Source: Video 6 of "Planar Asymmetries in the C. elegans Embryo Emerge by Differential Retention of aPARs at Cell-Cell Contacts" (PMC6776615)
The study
The authors film live C. elegans embryos around the 6- to 8-cell stage, when left-right asymmetry is being set up, and ask how flow of the actomyosin cortex relates to where polarity proteins sit, at cell-cell contacts and on the outer (apical) cell surface. They compare normal embryos with embryos in which regulators are reduced or mutated.

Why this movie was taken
It shows an embryo partially depleted by RNAi feeding of ECT-2, a RhoGEF previously reported to activate the small GTPase CDC-42. Single panel, left side of the embryo. Green is NMY-2::GFP (non-muscle myosin II heavy chain); magenta is mCherry::PAR-6 (an anterior/apical polarity protein). Spinning disk confocal, probably projected sections. Time is relative to completion of division of the ABp cell; the printed clock runs from 00:00:00 to 00:09:50 (h:min:s), 60 frames, about 10 s apart. Scale bar 5 µm. Individual cells are not labelled.

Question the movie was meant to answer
When ECT-2 is reduced, how do myosin and PAR-6 distribute over time at the cell surface and at cell contacts, and how do the cells move?

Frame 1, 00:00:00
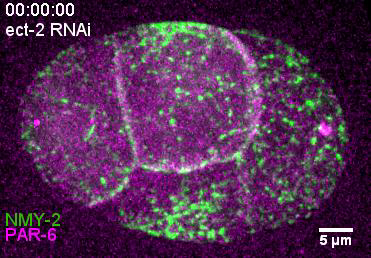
At about the six-cell stage, each cell is covered by a thin actomyosin cortex. There, NMY-2 motors pull on actin and can drive cortical flow, moving cells and carrying cortical proteins with it. PAR-6, with PAR-3 and the kinase PKC-3, marks the outer, contact-free surface of early blastomeres in earlier work, because the RhoGAP PAC-1 suppresses CDC-42 at contacts. ECT-2 is best known for activating RHO-1, which switches on myosin, and it has also been reported to act on CDC-42. Partial depletion therefore tests contractility and PAR-6 placement together, and the two effects may be hard to separate.

ABp has just completed division, so its left daughter, ABpl, is probably the large central cell, bordered by ABal anteriorly, EMS ventrally and P2 posteriorly. PAR-6 is already concentrated with some myosin along ABpl's contacts, while its outer face carries only diffuse PAR-6 and scattered NMY-2 foci. These borders are seen partly edge-on, which exaggerates their brightness. Myosin persists despite the RNAi: it is dense at ABpl's dorsal edge, perhaps left over from cytokinesis, and forms a clustered meshwork on the ventral cell. The compact PAR-6 spots near both embryo ends are probably polar bodies or midbody remnants. One frame cannot show flow.

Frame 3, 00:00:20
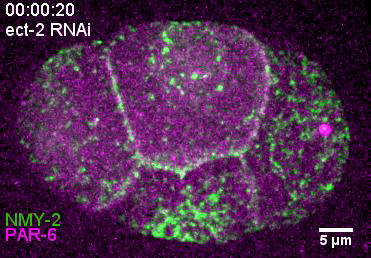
ABpl appears to be relaxing and spreading after cytokinesis. The dense NMY-2 along its dorsal edge breaks up into sparse foci within 20 s, while the dorsal parts of its borders move apart, mostly posteriorly, by a few micrometres in total. This fits the earlier guess of leftover division myosin, since losing that tension would let the cell widen, though rolling of the cell or a focal shift could contribute.

ABpl's outer face keeps few foci, now mostly in its dorsal half. Some overlap with PAR-6, but they change too much between frames to establish a flow. EMS, in contrast, keeps its dense ventral meshwork, so contractile organisation differs between cells despite the same RNAi.

PAR-6 remains at ABpl's contacts, but its posterior band is fainter, perhaps because that border has tilted. The ABpl–EMS contact now has a small NMY-2-marked kink toward EMS, possibly a local pull or a junction with a deeper cell.

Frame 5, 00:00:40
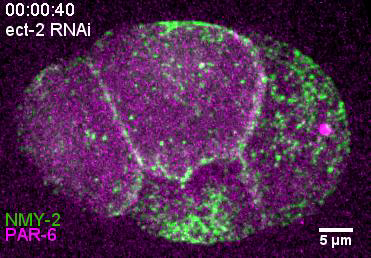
ABpl is now shifting and skewing rather than simply widening. Over 20 s the dorsal end of its border with ABal slides about 3 µm anteriorly, while the ventral end barely moves. ABal's dorsal corner rounds away, leaving a notch, and its ventral edge pushes posteriorly along EMS, so the two cells may be rotating past each other as the division ends.

Dense NMY-2 returns along ABpl's dorsal edge while foci on its outer face shrink and dim. This weakens my earlier reading that division myosin was lost: a pulse of recruitment, or rolling that brings the former ABpl–ABpr furrow region back into view, fits better. A coherent flow toward that edge is not established.

The ABpl–EMS kink persists and deepens, with NMY-2 in patches on its arms, consistent with local tension or a deeper junction. PAR-6 stays clearest on ABpl's anterior and posterior contacts. EMS keeps its ventral myosin meshwork, though individual clusters rearrange.

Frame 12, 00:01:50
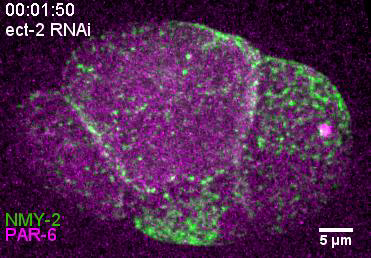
ABpl is advancing anteriorly and ventrally over its neighbours. Its dorsal corner with ABal moves about 2 µm between 00:00:40 and 00:01:00, then about 4 µm more, mostly ventrally, by 00:01:50. Its contact with EMS descends by 1-2 µm at its anterior end, while the P2 border shifts little. This resembles the anterior ABpl movement in the study's wild-type movie, so partial ECT-2 loss has not blocked it here. ABal also fades, so whole-embryo rotation may contribute.

The EMS kink straightens by about 00:01:00, making a lasting pull unlikely. ABpl's dorsal NMY-2 strip shifts toward P2, where a notch deepens as P2's dorsal edge gains a thin myosin line. Contraction or rolling could move the strip. ABpl's outer face still carries only scattered foci with no clear flow, whereas the wild-type ABpl has a dense NMY-2 ring there by 00:01:50; slower cortical assembly after ECT-2 depletion could explain this, but one embryo of each cannot prove it. EMS myosin is squeezed into a smaller, ventral exposed area, and P2's is mostly dorsal.

PAR-6 stays at ABpl's contacts without forming an obvious outer cap. Its posterior band looks broader and fainter, perhaps because that contact has tilted.

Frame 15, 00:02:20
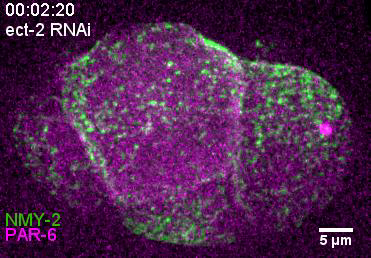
ABpl is rebuilding contractile cortex on its outer face while its whole body moves anteriorly. NMY-2 foci multiply there over 30 s, mainly in the dorsal half and beside the ABal contact, while the ventral half stays sparse. This probably reflects renewed myosin assembly after division, though more of the surface coming into focus could add to it.

Unlike before, the P2 contact now follows, shifting about 2 µm anteriorly. The ventral end of the ABal border advances further than its dorsal corner, so the border steepens. A bright focus that can tentatively be followed moves anteriorly by about as much as the P2 contact, suggesting transport with the cell more than flow across its cortex.

ABpl's dorsal NMY-2 condenses into a short band where the surface flattens beside P2, consistent with local contraction or a former furrow turning into profile. EMS's meshwork dims, perhaps by disassembly or rotation out of focus. PAR-6 remains at ABpl's contacts without an evident outer cap.

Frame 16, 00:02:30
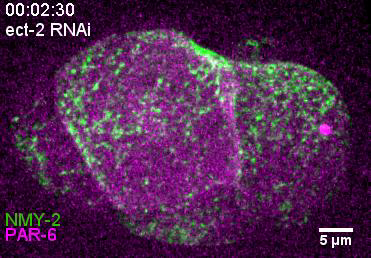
ABpl continues anteriorly, now with its dorsal rear corner leading the P2 contact. In 10 s the dorsal part of that border moves about 2 µm anteriorly while its lower part and P2's PAR-6-bright body barely shift, so the border bows and P2's dorsal edge extends into the space. Because P2's body stays put, whole-embryo drift is unlikely to explain this. ABpl rolling or skewing fits better, and its rounder anterior-dorsal corner and slightly lowered top agree.

The dorsal NMY-2 strip travels with the corner and thickens, and clustered foci and a short myosin line now lie just beneath it. Local contraction could be gathering myosin there, or a folded former furrow may be rotating into view; one interval cannot separate these.

PAR-6 at the dorsal P2 contact becomes a brighter, broader band, with NMY-2 along parts of both edges. This probably shows a tilted contact seen partly face-on, rather than new recruitment. ABpl's outer foci remain anterior-dorsal, without a demonstrable flow or PAR-6 cap.

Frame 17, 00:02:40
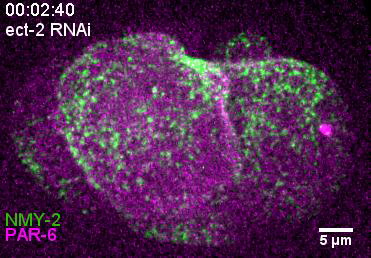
ABpl's dorsal rear corner keeps moving anteriorly and inward, and P2's cortex now moves with it. The dense NMY-2 strip shifts roughly 2 µm anteriorly and 1-2 µm ventrally in 10 s, becoming wider beneath a deepening notch. Foci also cluster below it, along the upper P2 contact. Local contraction could indent the corner, but a former furrow rolling into view would look similar.

P2's dorsal-posterior outline and several NMY-2 clusters move anteriorly by about 2 µm while its compact PAR-6 spot stays put. Rolling or flow in P2 is therefore possible, and my earlier use of a stationary P2 body to argue against whole-embryo rotation is weaker.

A rounded, NMY-2-dotted profile, only hinted at before, emerges dorsally above the junction. It is probably a deeper cell, perhaps ABpr, though a bleb is possible.

PAR-6 at the dorsal P2 contact narrows into a sharper line, supporting the tilted-contact explanation over new recruitment. ABpl still lacks an outer PAR-6 cap.

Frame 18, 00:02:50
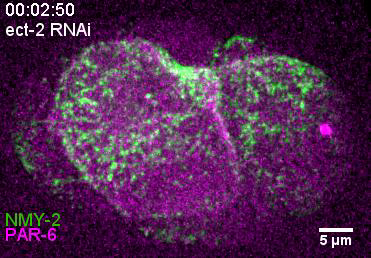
ABpl's outer cortex now appears to move across the cell as well as with it. A bright focus rich in NMY-2 and PAR-6 shifts about 1.3 µm anteriorly and ventrally in 10 s, close to the dorsal NMY-2 strip's movement and roughly twice the anterior border's advance. This is the best hint so far of cortical flow or rolling, though it rests on one focus over one interval.

NMY-2 foci gather into short lines and clusters across ABpl's middle and anterior-dorsal surface, probably as actomyosin contracts into bundles; the ventral surface stays sparse. The notch deepens while the strip stays compact, compatible with contraction or an inward-rolling furrow.

P2's NMY-2 clusters again move 1-2 µm anteriorly, but its posterior-dorsal outline barely follows, favouring cortical motion or rolling over simple translation. The deeper dorsal profile also shifts anteriorly, its rim now nearly continuous with NMY-2. PAR-6 remains on the increasingly slanted P2 contact, still without an outer cap on ABpl.

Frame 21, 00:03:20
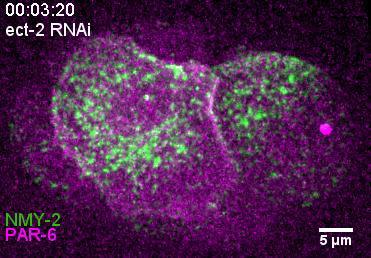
ABpl's outer cortex is now arranging myosin as a lopsided ring rather than sweeping in one direction. By 00:03:10, NMY-2 foci surround a sparse dorsal-central patch. They merge into larger clusters most densely in an oblique band across the mid-ventral face, with weaker arms anteriorly and beside the rear corner, and leave a myosin-poor ventral margin. Actomyosin contraction, fresh recruitment or both could build this, and it shows that considerable myosin still assembles despite partial ECT-2 loss. In the study's wild-type movie a more even ring is already present by about 00:01:40, so this one is later and lopsided, although one embryo of each cannot assign that to the RNAi. The double-positive focus moves only about 0.3 µm, so my earlier hint of sustained flow is weakened.

The rear corner slows: the dorsal NMY-2 strip moves about 2 µm further anteriorly by 00:03:10, then stops as it thins and fragments and the notch becomes shallower, as expected if local tension relaxes. PAR-6 sharpens on the bent dorsal P2 contact, probably as that contact turns edge-on, with no outer cap.

P2's NMY-2 gathers into coarser clusters. The deeper dorsal profile largely vanishes within 10 s, leaving bleb retraction or movement out of focus possible. EMS and ABal myosin fades further, consistent with ABpl covering them or with rotation.

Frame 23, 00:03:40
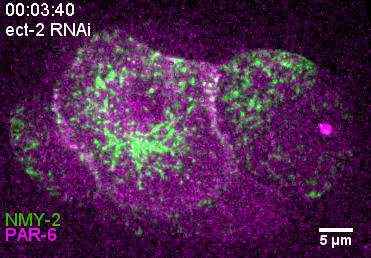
ABpl's outer cortex is contracting into a local focus. In 20 s the oblique NMY-2 band condenses into a dense mid-ventral patch with short fibres radiating from it, while foci thin out along the anterior-ventral margin. Foci pulled inward along actin, with some fresh recruitment, would produce this pulse-like pattern. It supports convergence toward the patch more than one-way flow, although individual foci cannot be followed securely. The dorsal-central region stays NMY-2-poor, and PAR-6 there remains diffuse. PAR-6 does not visibly gather with the myosin, so any local flow has not built a PAR-6 cap.

Dorsally, the NMY-2 strip shrinks and the notch flattens, consistent with local tension relaxing. The bent upper P2 contact, still kinked after 10 s, then straightens, and PAR-6 there becomes punctate with some NMY-2 overlap, perhaps through contact remodelling or tilt.

P2's coarse clusters break into smaller foci. ABal's myosin brightens again, arguing against simple progressive covering by ABpl; a pulse or rotation back into focus is possible.

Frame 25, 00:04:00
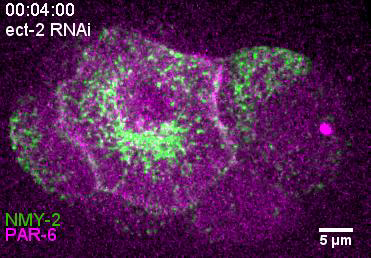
ABpl's outer cortex is compacting its contracted myosin into a dense domain. The radiating NMY-2 fibres shorten over 20 s, leaving a mid-ventral band with a sharp dorsal edge, continuous with anterior foci that partly ring the NMY-2-poor centre. The band's crest shifts about 1 µm dorsally and the anterior-dorsal cluster 2-3 µm ventrally and posteriorly, so material converges around the centre. The middle of the ABal contact also moves about 1.5 µm posteriorly, so cell-shape change accounts for part of this; local cortical flow probably adds to it, and turnover of foci could mimic it.

Some PAR-6 now overlaps the band and brightens patchily along its dorsal edge. This softens my earlier statement that PAR-6 does not gather there, but it is far from a cap and may partly be thicker or folded cortex.

A rounded, NMY-2-poor cell comes into view between ABpl's ventral-posterior edge and P2. It is probably E, because in the study's wild-type movie EMS has divided by now and E is the smooth, myosin-poor cell there; EMS division itself was not seen. P2's NMY-2 withdraws into a dorsal domain, as it also does in wild type, so P2's own polarity is a likely cause besides rotation. The upper P2 contact's PAR-6 first broadens, then sharpens, again consistent with tilt. A small fork appears where ABpl meets ABal, probably a deeper junction.

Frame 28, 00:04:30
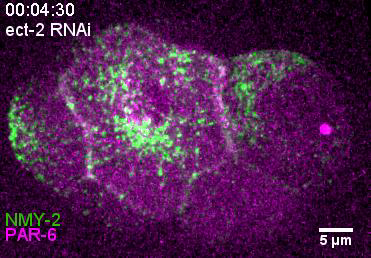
ABpl's contractile band keeps moving inward while its myosin stops increasing. The mid-ventral NMY-2 band still bears short fibres at 00:04:10, and its crest lies about 1 µm further dorsally by 00:04:20, closer to the NMY-2-poor centre. By 00:04:30 it is more granular but only slightly weaker, and anterior foci thin out, so recruitment and release may now be nearly balanced. The band's dorsal shift over the last minute, about 3 µm, fits short-range flow toward the centre more than one-way flow across the cell.

PAR-6 patches become clearer along the band's anterior-dorsal edge, where NMY-2 is also dense, rather than in the NMY-2-poor centre. Cortical transport could have gathered both proteins there, but local recruitment or folded cortex remains possible; there is still no broad cap.

The round, NMY-2-poor cell, probably E, becomes more distinct and ABpl's ventral-posterior border bends around it, with NMY-2 along that border. E is known to keep high cortical tension and a spherical shape [PMC8484649], which could make the more spread ABpl yield here. The ABal contact steepens as its ventral end moves about 1 µm anteriorly and its middle 1-2 µm posteriorly. PAR-6 on the P2 contact broadens and fades after 00:04:10, again compatible with tilt.

P2's dorsal myosin thins, but a compact cluster forms near the ABpl contact, so the earlier withdrawal from that side was not lasting.

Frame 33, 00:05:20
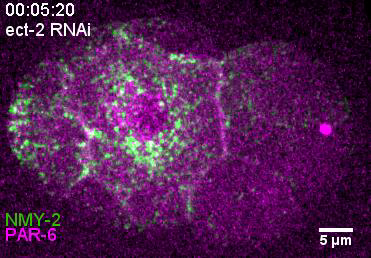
ABpl's outer cortex tightens its myosin ring while PAR-6 builds a patch on the ring's anterior-ventral side. From 00:04:40 the NMY-2 ring becomes more even, with its crest roughly 10 µm across and heaviest ventrally. PAR-6 brightens to about 1.5 times the cell's typical level, mostly along the anterior-ventral inner edge and overlapping NMY-2. The centre looks PAR-6-rich chiefly because NMY-2 is low there: its own PAR-6 has hardly risen by 00:05:20. A real outer PAR-6 domain is therefore forming, but offset from the ring's centre. Delivery with the myosin flow and local recruitment would both fit. After about 00:04:50 the ventral arc moves back ventrally by about 2 µm as it weakens, so the inward flow has ended.

In the study's wild-type ABpl, PAR-6 is already concentrated at the ring's centre by 00:02:50, at about twice its surroundings, so this domain is later and weaker, in one embryo of each.

At the ABal contact, NMY-2 collects at the bend and the ventral fork, so tension may be growing at those junctions. P2's cortical myosin fades steadily, perhaps through cell-cycle-dependent disassembly or rotation out of focus. The P2 contact sharpens and shifts by up to 1 µm anteriorly at its ventral end, continuing its change in tilt.

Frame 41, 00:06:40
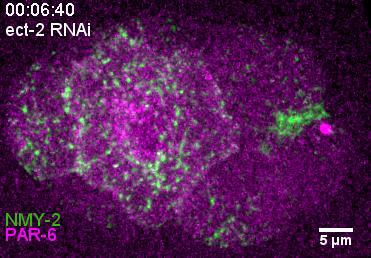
The posterior cell, P2, is probably entering cytokinesis. NMY-2 reappears sparsely near the compact PAR-6 spot by 00:05:50, then condenses between 00:06:10 and 00:06:40 into a dense band running about 7 µm anteriorly, as expected of a furrow separating P2's daughters. The earlier fading of P2 myosin therefore fits mitosis better than rotation, and P2 also fades before forming such a band at the same clock time in the wild-type movie. Two separated daughters are not yet clear, so a contractile pulse remains possible.

ABpl's outer cortex meanwhile relaxes. The ventral NMY-2 arc is still dense at 00:05:30, halves by 00:05:50, and becomes fine scattered foci. PAR-6 peaks at 00:05:30, when it first rises inside the NMY-2-poor centre, then softens only slightly and remains a central domain where NMY-2 is now sparse. It therefore outlives the strong myosin pulse, though its maintenance mechanism is unclear.

The cell that is probably E stands out at 00:05:50 as a round, NMY-2-poor body, then gains some ventral foci by 00:06:20. ABpl's posterior contact bends into a corner pointing toward P2's new band, its dorsal end shifting anteriorly by about 2-3 µm, probably as P2 changes shape. Myosin at the ABal contact disperses, weakening my suggestion of growing junctional tension there.

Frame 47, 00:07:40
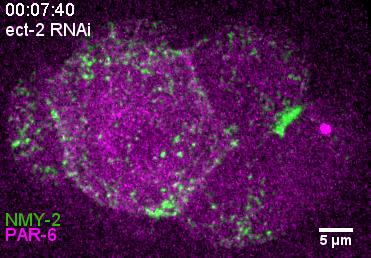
The posterior cell, P2, is now in cytokinesis, which makes the contractile-pulse alternative unlikely. Its broad NMY-2 band thins by 00:07:00, then shortens to a dense bar about 5 µm long. The bar's posterior end retreats 2-3 µm from the stationary PAR-6 spot as an indentation forms between a dorsal and a ventral lobe, probably future C and P3. A closing contractile ring explains this, so partial ECT-2 loss leaves enough contractility to furrow; complete separation is not yet visible.

ABpl's outer face loses most of its remaining foci while NMY-2 collects at its ventral tip, where a cluster forms by 00:06:50, shifts ventrally by 3-4 µm and compacts as the tip retracts. Local flow with turnover is plausible, though the cluster may partly belong to a ventral neighbour that ABpl covers. ABpl's outline rounds, and its ABal border moves about 2 µm anteriorly, perhaps as cortical tension changes before mitosis.

PAR-6 becomes diffuse. The domain survives more than a minute after the strong NMY-2 arc broke up and is lost mainly after 00:06:40, as ABpl begins to round. In the wild-type movie the much stronger domain also persists while myosin declines and disperses at this same stage. Its loss is therefore more likely tied to approaching mitosis than to the end of the myosin pulse, although neither movie reports the cell cycle directly.

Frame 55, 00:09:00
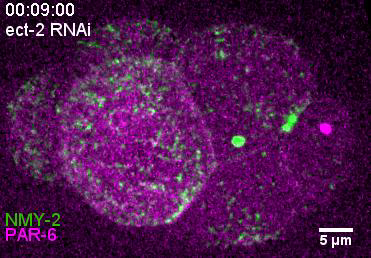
ABpl is rounding up, probably as it enters mitosis. Its polygonal outline approaches an oval, still slightly angular at the rear, with the posterior corner withdrawing about 3 µm, mostly after 00:08:30. The compact NMY-2 cluster at its ventral tip breaks up by 00:08:10, while many fine foci spread over the outer face and a thin NMY-2 line, partly overlapping PAR-6, forms along the ventral-posterior edge. A uniformly tensed cortex would round the cell this way. PAR-6 stays broadly mottled, without a new central domain.

P2's ring keeps closing: its bar shortens to about 3 µm by 00:08:50, leaving a faint trail where the daughters now meet. The wild-type bar is still about 5 µm long at 00:09:10, so closure is not slow here. Faint borders now separate dorsal, posterior and ventral cells, probably C, P3 and E, so part of what I took for P3's lobe is E.

A dense NMY-2 body appears beside ABpl's former posterior corner at 00:07:50, where small foci had gathered, and brightens and enlarges to about 1.5 µm across by 00:08:10. It resembles a midbody. The wild-type movie shows similar bodies before EMS divides, and released midbodies in early embryos hold NMY-2 for many minutes [PMC5087666], so an older remnant coming into focus is as likely as a new one; its origin was not seen.

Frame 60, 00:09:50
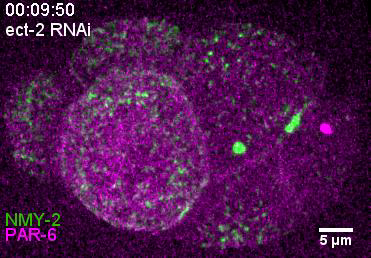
ABpl continues to round up, consistent with mitotic entry, but it has not begun to furrow by the end of the movie. Its posterior edge is still angular at 00:09:20; by 00:09:50 it is rounder, its dorsal edge having retreated about 2 µm ventrally as the neighbouring dorsal cell, possibly ABpr, becomes more exposed. Cortical tension could drive this, with rolling or neighbour movement contributing. ABpl in the wild-type movie is likewise rounded and unfurrowed at 00:09:10, so its timing does not look delayed.

The ventral-posterior NMY-2 line shortens to a small streak, while fine foci flicker across ABpl's outer face without coherent flow. PAR-6 stays diffuse there, perhaps slightly stronger centrally and ventrally, with a weak contact rim. No compact PAR-6 domain re-forms; wild-type ABpl lacks one at this stage too, which fits dispersal before mitosis better than a need for another myosin pulse.

P2's bar holds at about 3 µm, so its ring has closed as far as it will here or is becoming a persistent midbody-like remnant, as the wild-type bar also persists. The other NMY-2 body stays compact and shifts about 1 µm ventrally, still compatible with a midbody. Cytokinesis progressed despite partial ECT-2 depletion, but completion is not shown.

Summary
Actomyosin pulls the cortex of each blastomere, changing its shape and potentially redistributing PAR-6. Cell names here are inferred. After ABp divides (00:00:00), ABpl has PAR-6 on its contacts and scattered NMY-2 foci on its outer face. From about 00:00:40 to 00:03:00 it moves anteriorly and ventrally over its neighbours, though rolling or whole-embryo rotation may contribute.

By 00:03:10 myosin forms a lopsided ring, densest as a ventral band. The band compacts and moves about 3 µm inward by 00:04:20, then weakens slowly and breaks up between 00:05:30 and 00:05:50. PAR-6 gathers from about 00:04:00 on the ring's anterior-ventral side, enters its centre at 00:05:30, outlasts the ring, and disperses after 00:06:40 as ABpl rounds.

A round, NMY-2-poor cell, probably E, appears ventrally from about 00:04:00; EMS division was not seen. P2's cortical myosin fades before a furrow band forms (00:06:40) and shortens to a 3 µm bar by 00:08:50. ABpl rounds by 00:09:50 without furrowing. Partial ECT-2 depletion therefore leaves enough contractility for a myosin pulse and furrow ingression; completed cytokinesis is not shown.

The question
Partly answered. At the surface, NMY-2 changes from scattered foci (00:00:00) to a lopsided ring (00:03:10), which contracts with short-range inward flow (00:03:30 to 00:04:20), and finally to fine foci. PAR-6 stays on ABpl's anterior and posterior contacts from the start to at least 00:05:20 and is a weak rim at the end; changing tilt limits intensity comparisons. Its outer domain peaks at only about 1.5 times its surroundings (00:05:30). ABpl shifts anteriorly and ventrally, then rounds. Compared with the study's wild-type left-side movie, the myosin ring is more than a minute later (wild type about 00:01:40) and the PAR-6 domain is later, weaker and off-centre (wild type about twofold by 00:03:00). P2 furrowing and ABpl rounding come at similar times, so the whole embryo is not simply delayed. One embryo of each, without measured depletion or a CDC-42 readout, cannot show which differences ECT-2 loss causes, or through which GTPase.

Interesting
First, PAR-6 collects beside and over the dense myosin arc before it occupies the myosin-poor centre (00:04:30 to 00:05:30). Flow may deliver PAR-6 that a separate mechanism then centres or retains; the weaker, lopsided ring could explain the offset. I am fairly sure of the pattern, unsure of the mechanism. Tracking single PAR-6 clusters, imaging a membrane marker to exclude folding, and acutely inhibiting myosin would test this.

Second, the PAR-6 domain outlives the strong myosin ring and disperses as ABpl rounds, as in wild type. Cell-cycle phase, rather than myosin loss, may end it, and may also explain why P2's cortex fades while ABpl's is active. Moderately confident; a histone marker with cell-cycle delay in one lineage would test it.

Third, contact PAR-6 persists here, whereas in the study's cdc-42 RNAi movie it looks weak at contacts although a myosin ring forms by 00:02:50. Partial ECT-2 loss is therefore not a simple copy of CDC-42 loss. Confidence is low because depletion strength is unknown; a CDC-42 activity sensor and graded RNAi in several embryos would decide.

